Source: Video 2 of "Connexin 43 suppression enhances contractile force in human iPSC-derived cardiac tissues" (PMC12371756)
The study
The authors grow purified cardiomyocytes, made from the human iPSC line 201B7, as a tissue on a soft fibrin gel. They use an AAV6 virus to raise or lower GJA1, the gene for the gap junction protein connexin 43 (Cx43), and test contractile force and synchrony.

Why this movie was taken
It shows a tissue treated with AAV6-shGJA1 (knockdown of GJA1) on day 41 after the start of differentiation; Video 1 is the matching scramble-shRNA control. Cells were seeded on the gel on day 29 and given virus on day 30. This is a single-panel transmitted-light microscope view, with no fluorescent marker shown; colours carry no label information. The paper describes no electrical pacing for this recording. The frames carry no clock or scale bar, and the frame interval is not stated. The file has no caption of its own; it was matched by its number and the type of image.

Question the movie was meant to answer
Does a tissue with GJA1 knockdown move on its own, and if so, how does the timing of movement compare between neighbouring areas?

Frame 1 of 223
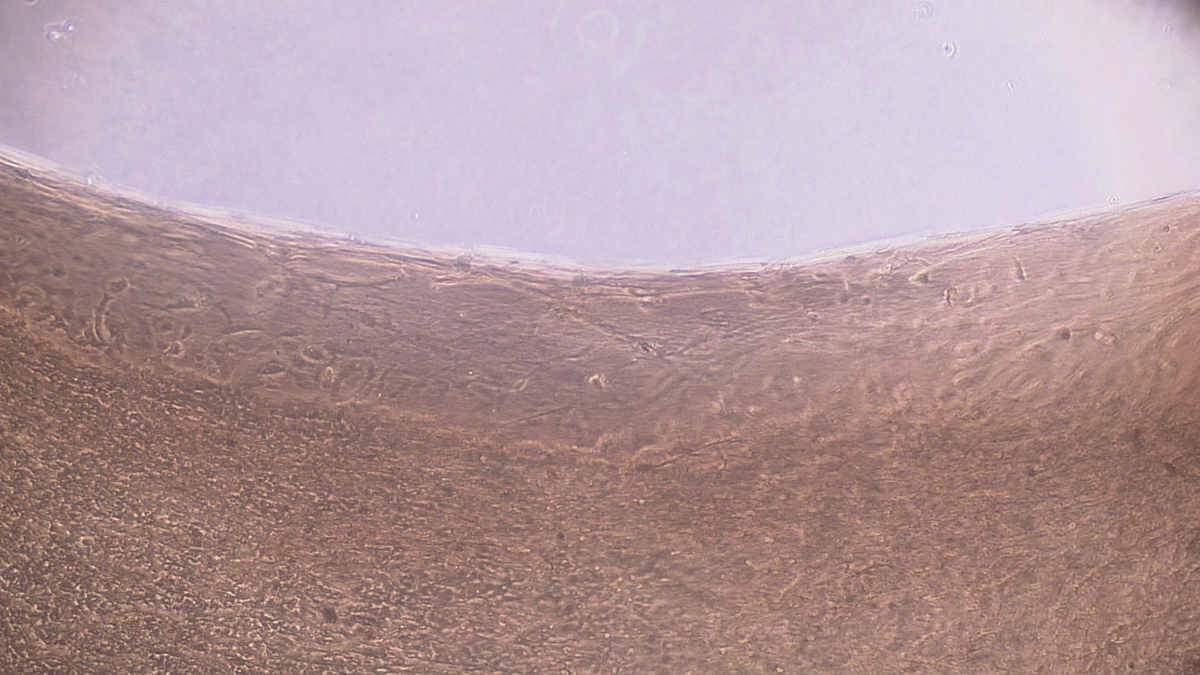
This is a sheet of human iPSC-derived cardiomyocytes that has spent about 12 days on soft fibrin, a base compliant enough for the cells to deform when they shorten. In such cells, a spontaneous action potential lets in calcium, which triggers further release from the sarcoplasmic reticulum and makes the sarcomeres shorten. Gap junctions, built largely from Cx43 in ventricular-type myocytes, pass depolarising current to neighbours, so one pacemaking area can normally drive the whole sheet. The GJA1 knockdown, 11 days old here, should weaken that link. The test is whether areas still beat, and whether they beat together; mechanical pull through the shared gel could also move a quiet area, so movement alone will not prove local excitation.

The tissue is intact and continuous at this point, with a dense, granular cell layer lying behind a smoother margin that holds scattered rounded and elongated cells, probably gel with fewer cells. Fine strands run along the free edge, and much of the texture lies parallel to it; the inward-bowed edge probably reflects sustained tension from cells compacting the fibrin. One still frame cannot show whether the tissue is contracted or relaxed, and nothing visible reports how much Cx43 remains.

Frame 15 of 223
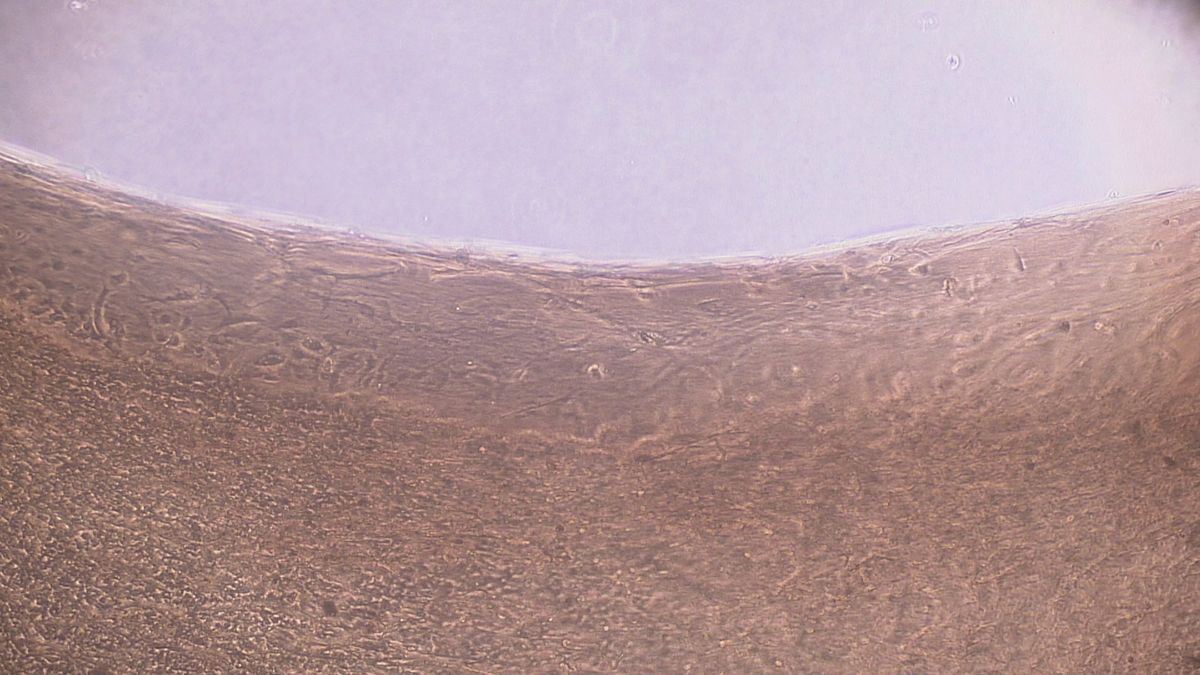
The tissue moves on its own, and it is probably ending one spontaneous contraction and beginning to relax. Over frames 1 to 3 the sheet makes a last, slowing step away from its free edge. It holds for a frame or two, then returns toward the edge from about frame 6, gently at first and faster through frame 15. A decelerating step, a brief hold and a slowly gathering return fit shortening that gives way as calcium is pumped back and cross-bridges detach; a new contraction would be expected to start more abruptly. No full beat has been seen yet, so the phase is still a guess. Floating particles do not follow the tissue, which argues against a simple shift of the view.

Cells in the inner margin travel furthest, the free edge less and marks deep in the dense layer least. The dense layer is therefore lengthening across the edge while the outer margin narrows, as expected if a shortened, myocyte-rich layer is letting go and the fibrin recoils. Left, centre and right all return within about a frame of each other; one partial relaxation, aligned by a shared gel, cannot settle synchrony.

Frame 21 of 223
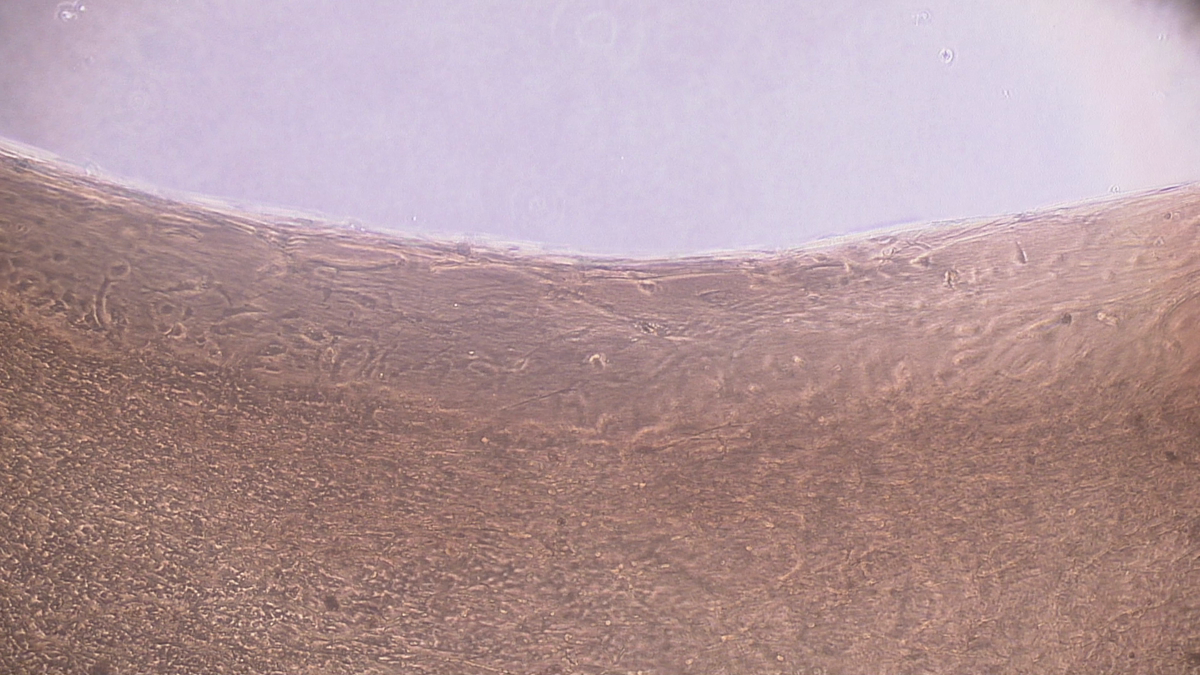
The tissue is still relaxing: it keeps shifting toward the free edge through frame 21, fastest at about frames 15 to 17 and more slowly after that. No area has begun to shorten again. The slowing probably means that most calcium has left the cytosol and most cross-bridges have detached, so less stored strain remains in the fibrin to push the sheet back.

Cells in the middle of the smooth margin and the nearby border of the dense layer advance farther than the edge itself, and a mark deep in the dense layer moves only a little over half as far as the margin cells. The dense layer is therefore re-lengthening across the edge, while the outer margin is squeezed against its taut border, whose strands may resist further displacement.

The left, central and right margins all advance together to within about a frame, with no area opposing its neighbours. Loose coupling could hide behind this shared recoil, since the fibrin averages local forces.

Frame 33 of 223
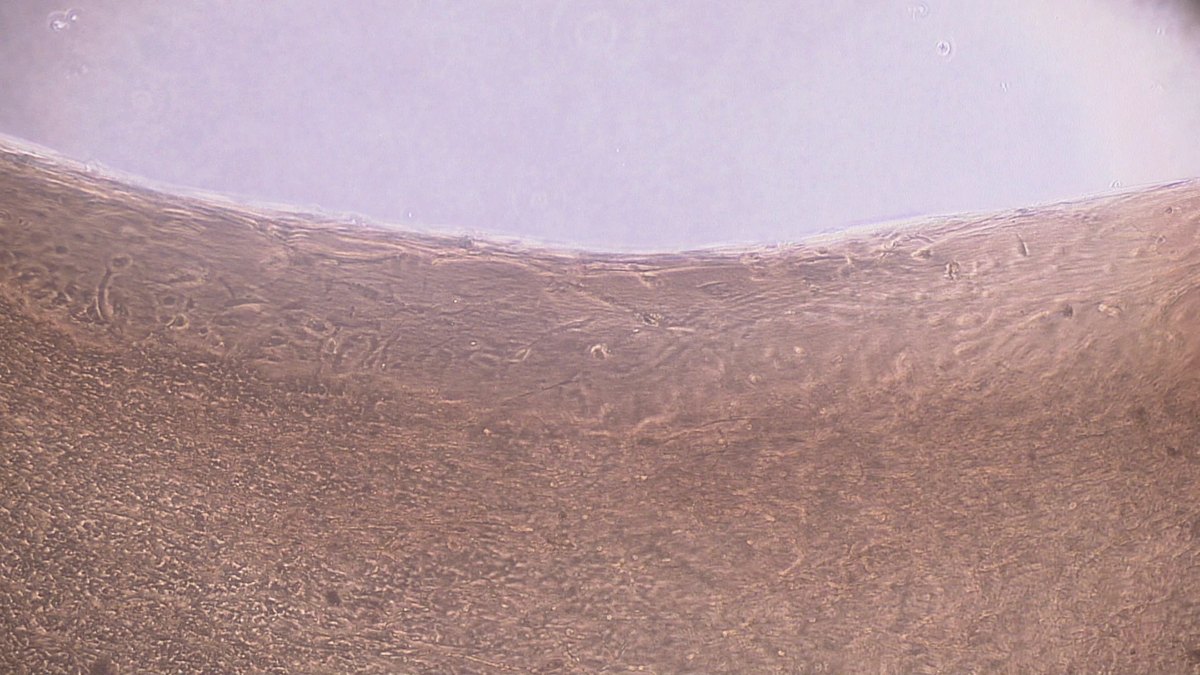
The tissue relaxes in two steps. Its return toward the free edge almost stalls around frames 24 to 27, then speeds up again and makes a second recoil at about frames 30 to 33. Simple recoil of viscoelastic fibrin should only slow down, so a pause and a second acceleration suggest that some myocytes held their force, or were activated again, before letting go together.

The pause is not quite the same everywhere. The dense layer on the right side of the field keeps its remaining shortening from about frames 23 to 28, while the left side goes on slowly re-lengthening. That is the first hint of a timing difference between neighbouring areas. It is small, and late-relaxing tissue just outside the field could also produce it by pulling through the gel.

Cells in the central margin again advance furthest, the dense-layer border a little less, and the edge and deep marks clearly less. All areas still drift the same way, so no region visibly opposes another, and shared recoil says little about electrical coupling after GJA1 knockdown.

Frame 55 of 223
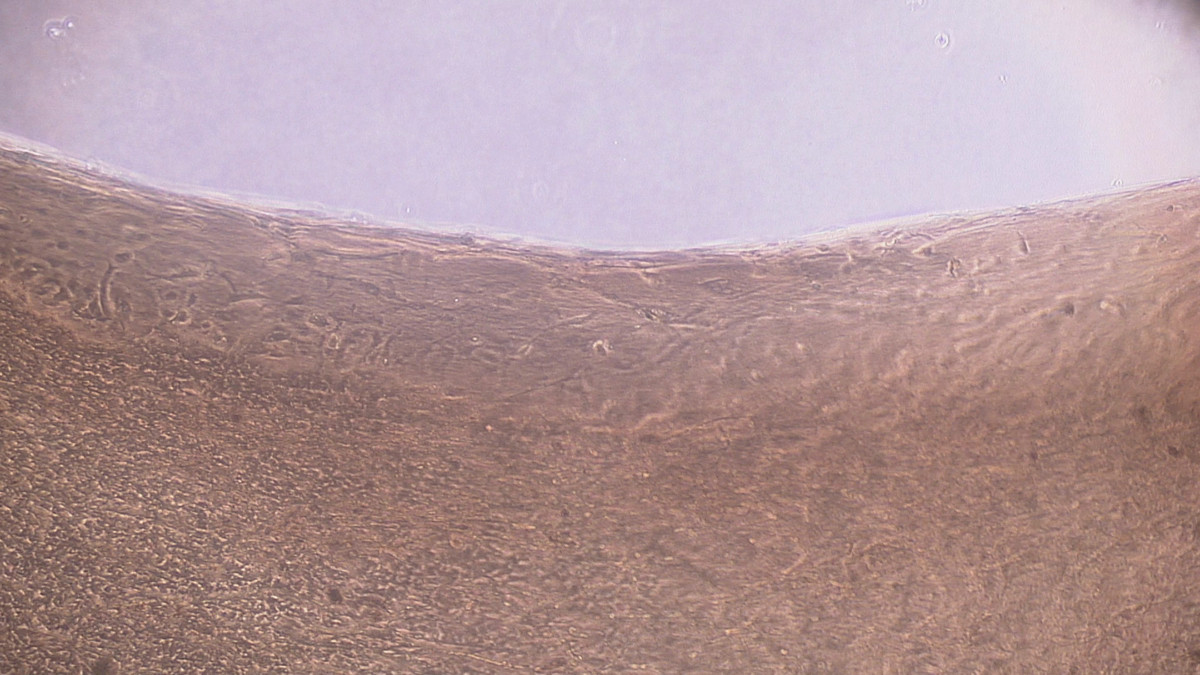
The tissue finishes its second recoil and settles into rest. The margin cells and the dense-layer border make most of their last advance toward the free edge by about frame 37, then barely move through frame 54. Calcium has probably been pumped back into the sarcoplasmic reticulum, cross-bridges have detached, and the fibrin has returned close to its resting shape. A sustained contraction is not excluded by stillness alone; the direction of the next fast movement should decide.

That movement may just be starting. In frame 55 the right side of the sheet takes a first small step away from the free edge, while the left side is still at rest. An inward start from rest is what shortening would look like, and it would make the earlier outward movement relaxation.

During the rest itself no area twitches, on the left, in the centre or on the right. Weakly coupled areas could have fired out of step with little gel motion to hide it, so the quiet argues against strong independent beats in this pause.

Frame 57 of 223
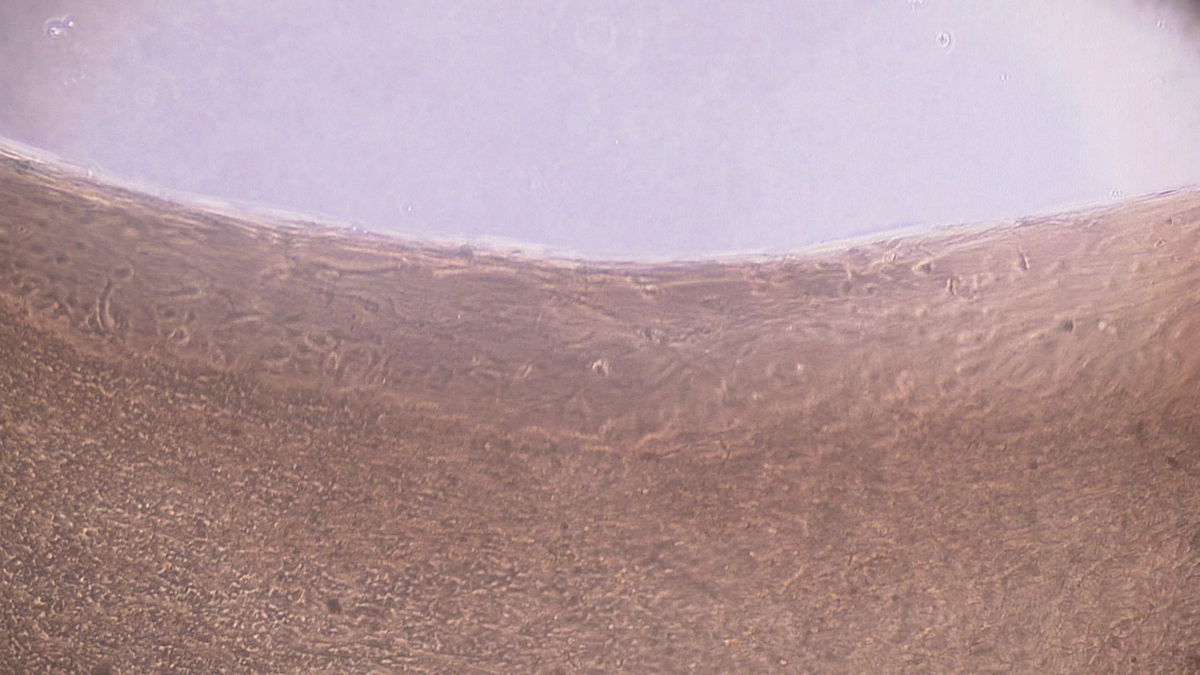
The tissue fires a spontaneous beat. The whole sheet snaps away from its free edge, far faster than any outward movement before it. Such an abrupt start from rest fits an action potential triggering calcium release and sarcomere shortening, and it supports relaxation for the earlier outward movement. The strain agrees: margin cells and the dense-layer border move inward farther than a deeper mark, so the myocyte-rich layer shortens across the edge, while the outer margin is stretched because the edge lags behind it. The outer margin is therefore probably pulled passively.

The start is not quite simultaneous. The right side, which moved first in frame 55, is ahead; the left joins by frame 56 and runs about 0.6 frame behind, with a smooth gradient between them. That fits activation spreading from the right, though motion need not follow voltage exactly: in other human iPSC-cardiomyocyte sheets, excitation spread in one direction while contraction began at several sites [PMC7511828]. The knocked-down tissue thus beats nearly together here, through remaining electrical coupling, gel pull or both.

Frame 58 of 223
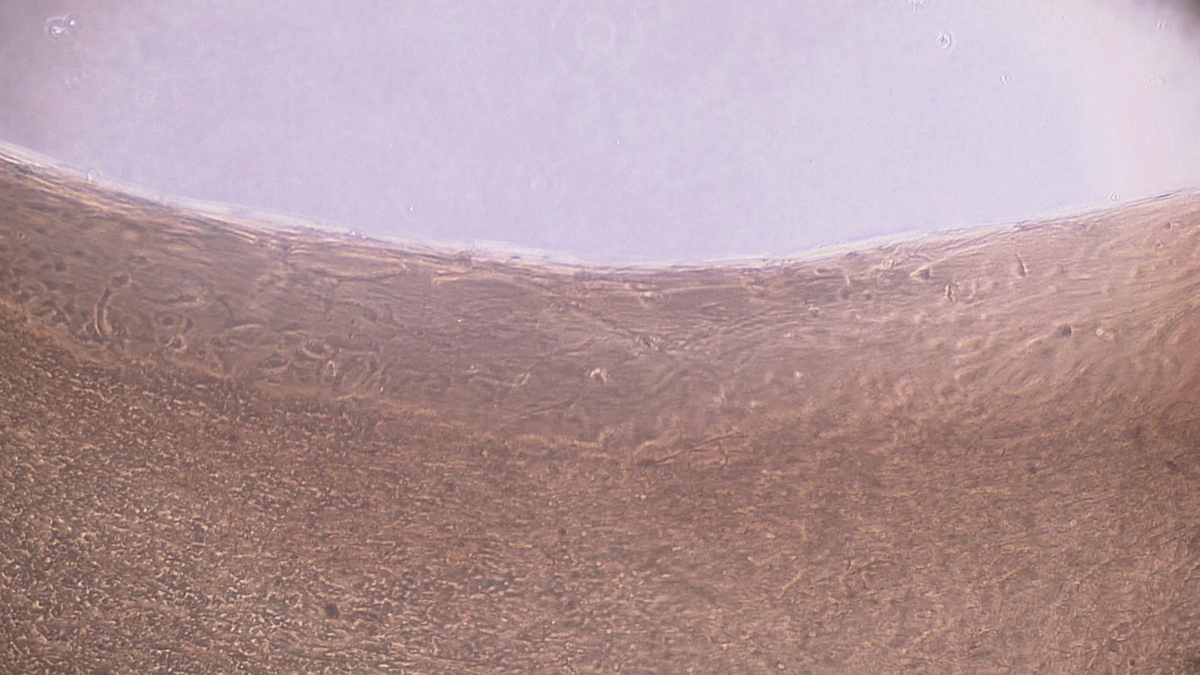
The knocked-down tissue is still in the shortening phase of the same beat: it moves further away from its free edge with no sign of return, but more slowly than a frame earlier. Cross-bridges are probably still cycling on calcium released at the start of the beat, against a rising pull from the stretched fibrin.

The strain pattern persists. In the centre, margin cells move inward most, the border of the dense layer slightly less, the edge less again and a deeper mark least. The dense layer is therefore compressed across the edge while the outer margin is stretched, which further supports active shortening in the myocyte-rich layer and a largely passive outer margin. Strands and creases near the border look sharper, perhaps because the gel is folding there, though slower motion could do the same.

The left side now moves as fast as the right or slightly faster, because it started later and is catching up. No area opposes its neighbours. Coordinated but slightly staggered shortening cannot separate residual coupling from shared gel pull.

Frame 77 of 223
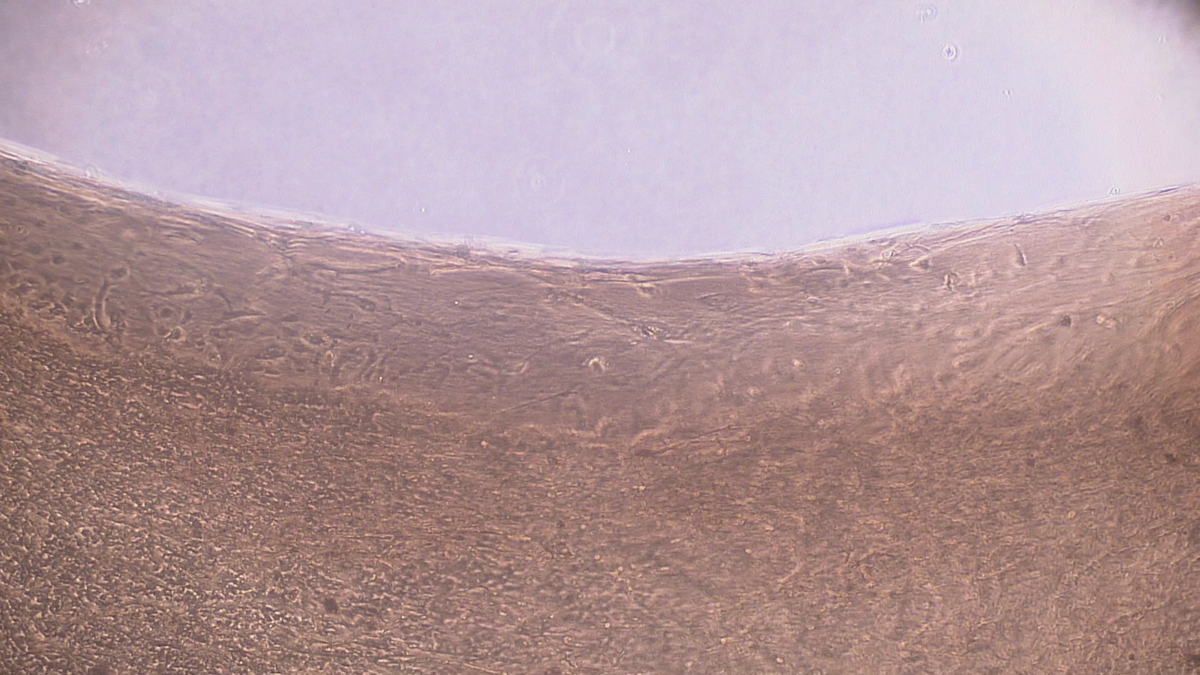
The knocked-down tissue has completed the shortening phase of its beat and is now relaxing. It is furthest inward at about frames 61 to 63, starts back slowly, then returns faster toward the free edge and is still moving at frame 77. Cytosolic calcium is probably being pumped back into the sarcoplasmic reticulum, letting cross-bridges detach and the stretched fibrin recoil. Relaxation clearly takes longer than the few frames the snap inward needed, as is typical of cardiac muscle.

The strain now reverses: central margin cells and the dense-layer border return most, the edge and a deeper mark less, so the dense layer re-lengthens and the outer margin narrows. The same return began about 58 to 59 frames earlier, near frame 6, which gives a first estimate of the spontaneous cycle.

The right side leads the early return by about 0.6 frame, as it led the shortening, so areas that were activated first also let go first. The gap has shrunk by mid-return. No extra twitch shows, though passive gel recoil would help align the areas whatever coupling remains.

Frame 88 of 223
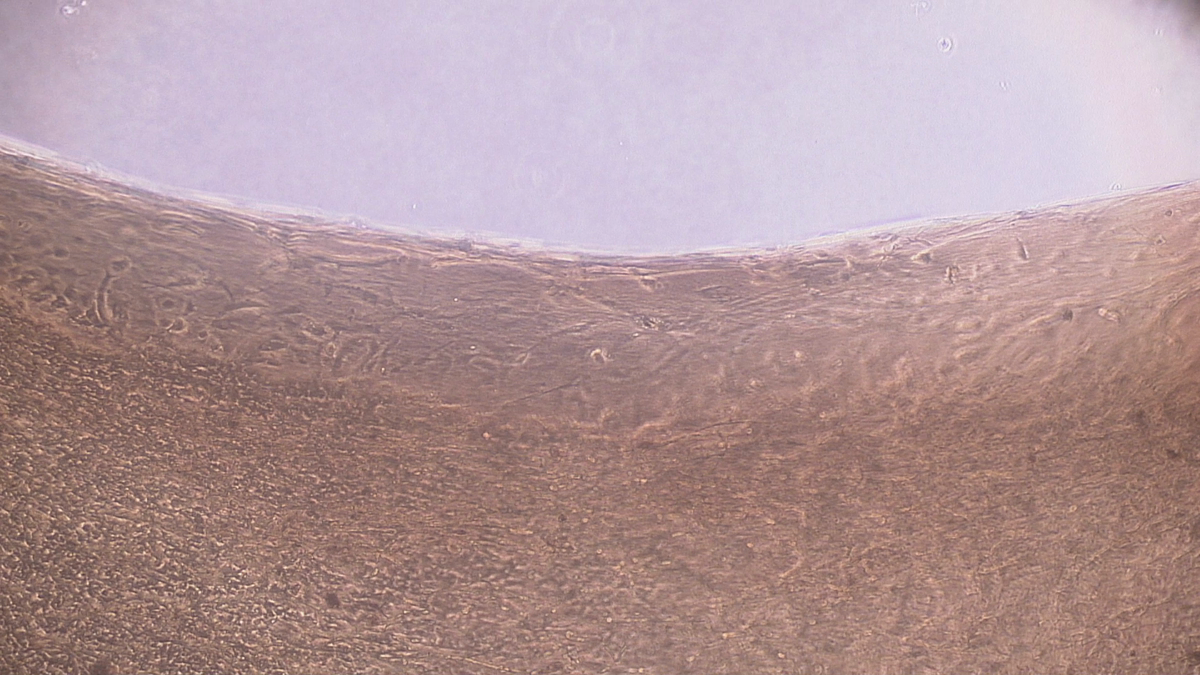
The knocked-down tissue pauses part-way through relaxation. Its return toward the free edge slows sharply by about frame 82, almost stalls around frames 83 to 85, and picks up slightly again by frame 88. The margin is still well short of the resting position it held before the beat: about a quarter of the beat's displacement remains. Relaxation is therefore not nearly complete, and some myocytes probably still bear force or have been activated again; viscoelastic fibrin alone should slow smoothly.

A similar stall came before a second recoil in the first relaxation, at frames 24 to 27, so the two-step return repeats. The dense layer on the right again keeps its remaining shortening for several frames, about 80 to 85, while the left side continues to re-lengthen. The whole sheet also slides slightly toward the right during the stall. Late-relaxing or reactivated tissue on or beyond the right side would explain all three, but the sideways slide is also part of the normal recoil.

No area clearly reverses. Margin cells still return furthest, the dense-layer border slightly less, and the edge and deep mark least.

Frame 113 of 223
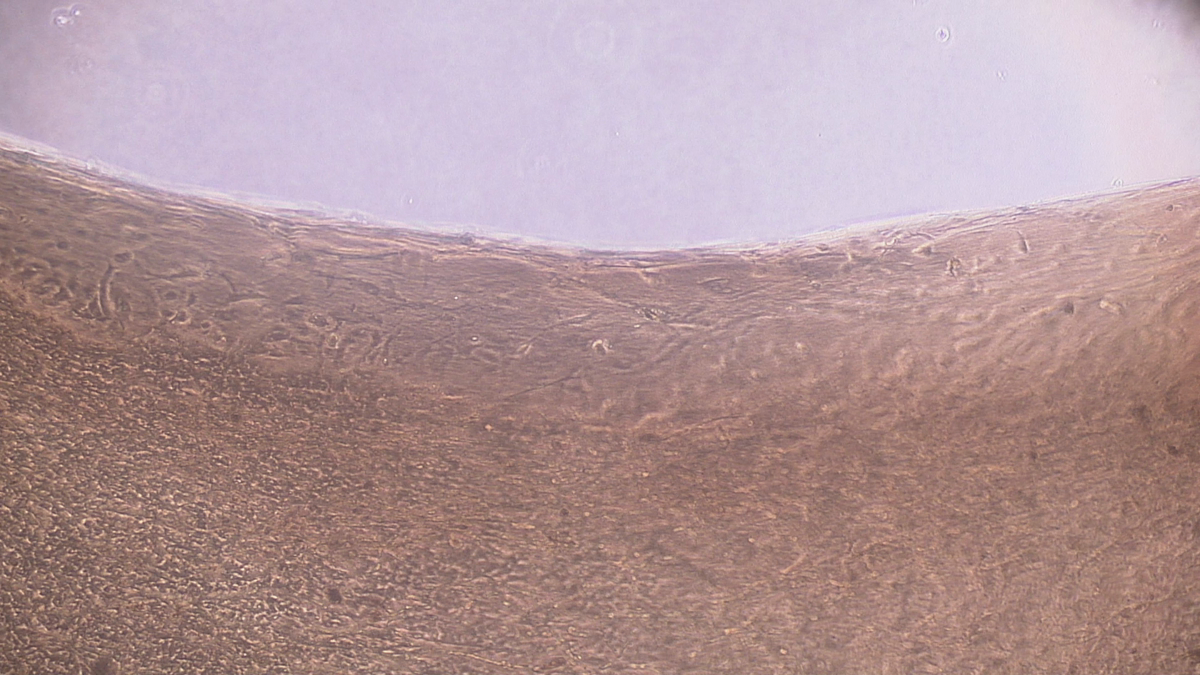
The knocked-down tissue makes its second recoil and returns to rest. From frame 88 the sheet speeds up toward the free edge, most strongly at about frames 89 to 92, slows by about frame 97 and holds nearly still through frame 112. The force still held during the stall has therefore been released over a few frames, as at frames 30 to 33, and the fibrin has probably reached its resting shape while pacemaking cells drift toward threshold. Transmitted light shows neither calcium nor voltage.

Central margin cells and the dense-layer border again return about 1.5 to 1.8 times as far as the edge or the deeper mark.

In frame 113 the right side of the sheet takes a first small step inward while the left is still at rest, so the next beat is probably beginning there, about 58 frames after the last one began on the same side.

The left, central and right areas are all quiet during the rest itself, and none twitches. With little gel motion to hide a sizeable local beat, this pause argues against strong independent firing between beats, but not against slowed conduction.

